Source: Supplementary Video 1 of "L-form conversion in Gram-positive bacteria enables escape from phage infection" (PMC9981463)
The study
The authors add bacteriophages, or purified phage endolysins (enzymes that cut the peptidoglycan cell wall), to Gram-positive bacteria, mainly Listeria monocytogenes, and follow the cells by light microscopy, plating and cryo-electron tomography. They compare osmoprotective with ordinary hypotonic medium.

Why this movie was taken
It is part of the first description of infection in osmoprotective medium. The bacteria are L. monocytogenes strain Rev2, rod-shaped when walled, expressing chromosomally integrated eGFP (green). They were mixed in liquid DM3 medium, with succinate as osmoprotectant, with A006 ΔLCR, a strictly lytic phage mutant lacking the lysogeny control region. The phage carries no fluorescent label. According to the methods, imaging began about 6 h after phage was added, with cells on DM3 agar at 30 °C. This file is a single panel showing the green channel only. The printed clock runs from 0 to 60 min over 7 frames (about 10 min apart if evenly spaced); 0 min is the start of imaging, not of infection. Scale bar 2 µm.

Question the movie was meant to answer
What happens, if anything, to the shape, integrity and green fluorescence of individual bacteria during an hour of imaging after phage exposure in osmoprotective medium?

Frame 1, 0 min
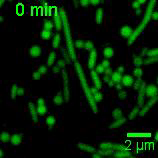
Listeria monocytogenes normally keeps its rod shape because a cross-linked peptidoglycan wall bears the turgor pressing on the membrane. Late in a lytic infection, phage holin opens the membrane and endolysin cuts that wall from within. In hypotonic medium the unsupported membrane then bursts, but succinate in DM3 lowers the osmotic difference, so a cell that loses its wall could survive as a sphere. Cytosolic eGFP reports this: a cell keeps its signal while its membrane holds and should go dark quickly if it ruptures.

About six hours after phage addition, the population is already mixed. Many cells are still rods roughly 0.5 µm wide, and some form long filaments or end-to-end chains, so their walls still hold shape. Among them sit bright spheres up to about 1 µm across, too wide to be rods seen end-on; these cells have probably lost much of their wall yet retain cytoplasm. A few spheres touch or bulge from narrower bodies, as if membrane were escaping through a local wall breach, though chance contact is possible. Small, dim round bodies could be fragments, leaky cells or out-of-focus cells. The unlabelled phage cannot be seen, so which rods are infected, and whether endolysin also attacks neighbours from outside, remains open.

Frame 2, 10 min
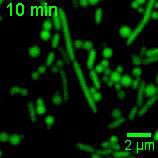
At least one walled cell appears to lose its rod shape in this interval, which suggests that the spheres are still being produced. In the cluster beside the scale bar, an elongated cell gives way to a few rounded bodies, and a bright sphere about 0.6 µm across now sits outside its former outline. The likeliest cause is endolysin cutting the wall until turgor pushes membrane and cytoplasm out through a breach. The new sphere is bright with eGFP, so the cytoplasm was at least partly kept rather than spilled. At the opposite side of the field, a short rod beside a small round cell becomes stubbier and irregular, either another wall failing or the cell tipping over.

The large spheres present at the start keep their size and signal, so their membranes are holding, as expected if succinate limits water influx. Most rods and the long filaments also keep their shape, so wall loss is not synchronous. Whether the converting cells were infected or attacked from outside cannot be told here.

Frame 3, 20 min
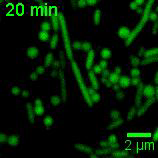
A second walled cell finishes turning into a sphere, so wall loss is still going on cell by cell. The stubby, irregular rod seen at the last time point is now a round body about 0.7 µm across, separate from its smaller neighbour. It is wider than a rod, which favours wall failure over tipping, and it keeps its eGFP, so its membrane probably stayed largely sealed. Beside one medium sphere in the crowded cluster, a narrow body also becomes rounder and brighter, possibly another conversion.

Not every cell fares as well: two small, dim bodies and a thin rod left of the long filament chain fade further, beyond the slight dimming of the field, probably from slow leakage or focus loss. Both segments of that long chain look roughly 10% shorter yet stay bright. Falling turgor could relax a stretched wall this way, as could tilting. The large spheres persist, so their membranes are still holding.

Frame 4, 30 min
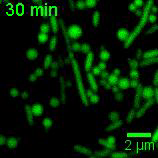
The upper segment of the long filament chain pours most of its cytoplasm into a new sphere, the clearest wall failure so far. A bright sphere about 1.2 µm across now sits against its side, while the segment remains as a dim strand of full rod width. Endolysin has probably opened a local breach, through which turgor drove membrane and cytoplasm out. The strand still has about 40% of the intact rod's brightness, so it is probably not a bare wall but a sleeve that still holds some membrane-bound cytoplasm, although part of it may be out of focus. A rod this long has enough membrane to enclose such a sphere without growth, and the sphere's strong signal argues against rupture. The segment below stays rod-shaped and only somewhat dimmer, so a septum at the dim junction between them probably separated their cytoplasms. The shortening seen earlier in both may have been early wall weakening, but the lower one has neither shortened further nor converted.

Near the opposite edge, a two-lobed cell becomes one sphere about 0.9 µm across beside a dim rod, probably as its narrower lobe emptied into the rounder one. Older large spheres persist.

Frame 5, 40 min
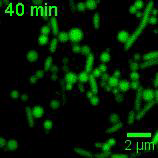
The lower segment of the long chain, still walled at 30 min, has now lost its rod shape. Two bright spheres, each about 0.9-1 µm across, flank its former line about a third of the way along from the junction with the upper segment, with a smaller body against one. Endolysin has probably opened the wall there, or two cells separated by a septum were breached. The rod's membrane could enclose both spheres without growth, and their strong eGFP argues that most cytoplasm stayed enclosed. A short faint tail still runs from one sphere toward the far pole, perhaps cytoplasm not yet drawn out; the rest of the wall, if it remains, would be invisible in this channel.

The upper strand has also gone, and a second sphere, about 0.85 µm across, sits where it ran, beside the first. The cytoplasm left in the strand has probably pulled together into this sphere, so one segment gave at least two separate bodies rather than emptying fully into the first.

Beside the scale bar, another elongated body rounds up. A dim rod that had moved into view at the edge of the field is nearly gone, most simply because it moved on, though leakage or focus loss is possible. The older large spheres persist.

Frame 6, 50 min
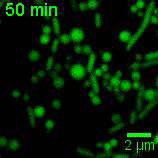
Wall-deficient bodies formed from the lower chain segment have probably become one, showing that they remain fluid after escape. In place of the neighbouring 0.9-1 µm spheres and the smaller body beside them, one very bright sphere about 1.3 µm across now sits between their former sites. It holds about 90% of their summed eGFP signal, and its volume roughly equals theirs combined. They were perhaps lobes of one cytoplasm still joined through a neck at the wall breach, which would weaken my septum suggestion, or separate spheres that fused. Osmotic swelling of one sphere does not explain this, because swelling dilutes eGFP without adding any, whereas the new sphere carries nearly twice the signal of the larger earlier one. The faint tail on the far side is now a small separate round body.

A dimmer sphere, about 0.9 µm across, also appears roughly 1 µm from where a thin, dim rod lay beside the chain. That rod was still faintly visible at 40 min and is now gone, so it has probably rounded up too, although drift into focus is possible. Its low eGFP fits a cell that was already dim before its wall failed.

Elsewhere no clear new wall failure appears: most rods, the other long filament and older spheres persist, while a few small bodies fade, by leakage or focus loss.

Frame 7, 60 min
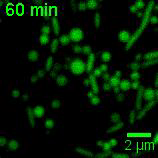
The newly formed wall-deficient cells hold together but are not anchored. The 1.3 µm sphere left by the long chain shifts about 0.4 µm toward the upper sphere pair with no clear change in size or eGFP, while its dimmer neighbour moves about 0.3 µm in a different direction. Neither seems tethered to an old wall. The large sphere's stable size argues against continuing osmotic swelling and suggests that water influx is balanced. Mobility alone does not undo the merging seen before: the dim neighbour carries only about a quarter of the large sphere's eGFP, too little to be one of the earlier bright pair unless it leaked.

No rod clearly converts in this interval. Most rods and the other long filament remain, perhaps uninfected, at an earlier infection stage or less exposed to endolysin. A few faint bodies near the former chain fade further, by leakage, bleaching or focus loss.

Over the hour, several walled cells became eGFP-retaining spheres, and large spheres mostly persisted, consistent with osmotic protection. Fluorescence shows retained cytoplasm, not viability, and without hypotonic or phage-free controls here, neither succinate's role nor the phage's is proven.

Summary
In *Listeria*, the peptidoglycan wall bears turgor and sets the rod shape. Phage endolysin is known to cut this wall; in osmoprotective medium the exposed membrane may then round up instead of bursting. At 0 min, about six hours after phage addition, rods, filaments and bright spheres already coexisted, so wall loss had probably begun. By 10-20 min, cells near the scale bar and a short rod beside a small round cell had rounded up. The long chain converted in steps. Its upper segment gave a sphere of about 1.2 µm at 30 min, leaving a dim strand with some cytoplasm that a second sphere replaced at 40 min. Its lower segment gave several rounded bodies at 40 min. By 50 min one sphere of about 1.3 µm, with about 90% of their combined eGFP, lay along the lower segment's former line, probably because they merged; it had shifted but stayed intact at 60 min. A thin, dim rod beside the chain was probably replaced by a dim sphere at 50 min. Bright eGFP shows that the bright spheres kept much of their cytoplasm. Most other rods and older large spheres persisted, while several faint bodies dimmed.

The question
Individual walled cells became spheres at different times and largely kept their eGFP, most clearly in the long chain between 20 and 50 min. Their membranes therefore mostly held after the rod shape was lost, and no large sphere visibly burst between frames, including up to 60 min. Many rods did not change, and some small or thin bodies faded through leakage, bleaching or focus loss. The movie answers the question partly: shape change and cytoplasm retention are clear for several cells. It does not show which cells were infected, whether endolysin acted from inside or outside, whether spheres were viable, or whether succinate saved them. The study's companion movies with purified endolysin Ply006 help: endolysin added from outside turned rods into eGFP-retaining spheres in osmoprotective medium, whereas in hypotonic medium fluorescent cells disappeared within about 9 min. External endolysin is therefore sufficient, and it may fit these sealed spheres better than internal lysis, where holin would already have opened the membrane; this is a guess for the present cells. In the close-up companion movie a rod bulged out within about 8 s and emptied in about 70 s, so ten-minute gaps hide the escape itself.

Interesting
1. The two chain segments converted in successive intervals (30 and 40 min) while most rods did not. They may have shared an infection history, or endolysin released by one may have attacked the other. The sequence is clear, the cause a guess. In *Bacillus subtilis*, released prophage endolysin damages neighbouring walls (PMC5589764), but filtrate from a phage-infected culture did not produce wall-deficient cells (PMC9174709). Labelled phage, a membrane dye to find septa, and added endolysin-blocking antibody could separate these.

2. Neighbouring bodies at 40 min were replaced by one larger sphere at 50 min whose eGFP and volume roughly match their sum. Merging is therefore likely and swelling of one sphere is not enough, but true fusion of separate cells cannot be told from lobes of one cell flowing together. Fusion could mix genomes or carry phage into uninfected cytoplasm. Faster three-dimensional imaging of mixed eGFP and red-protein strains would test it.

3. Both chain segments became about 10% shorter at 20 min, before converting; the lower went from about 4.7 to 4.2 µm and then stayed there at 30 min. This could be wall relaxation as turgor falls, an early sign of membrane permeabilization. My confidence in this cause is low, because tilt could do the same. Tracking length in three dimensions with a membrane-potential dye, in wild-type and endolysin-defective phage infections, would test it.

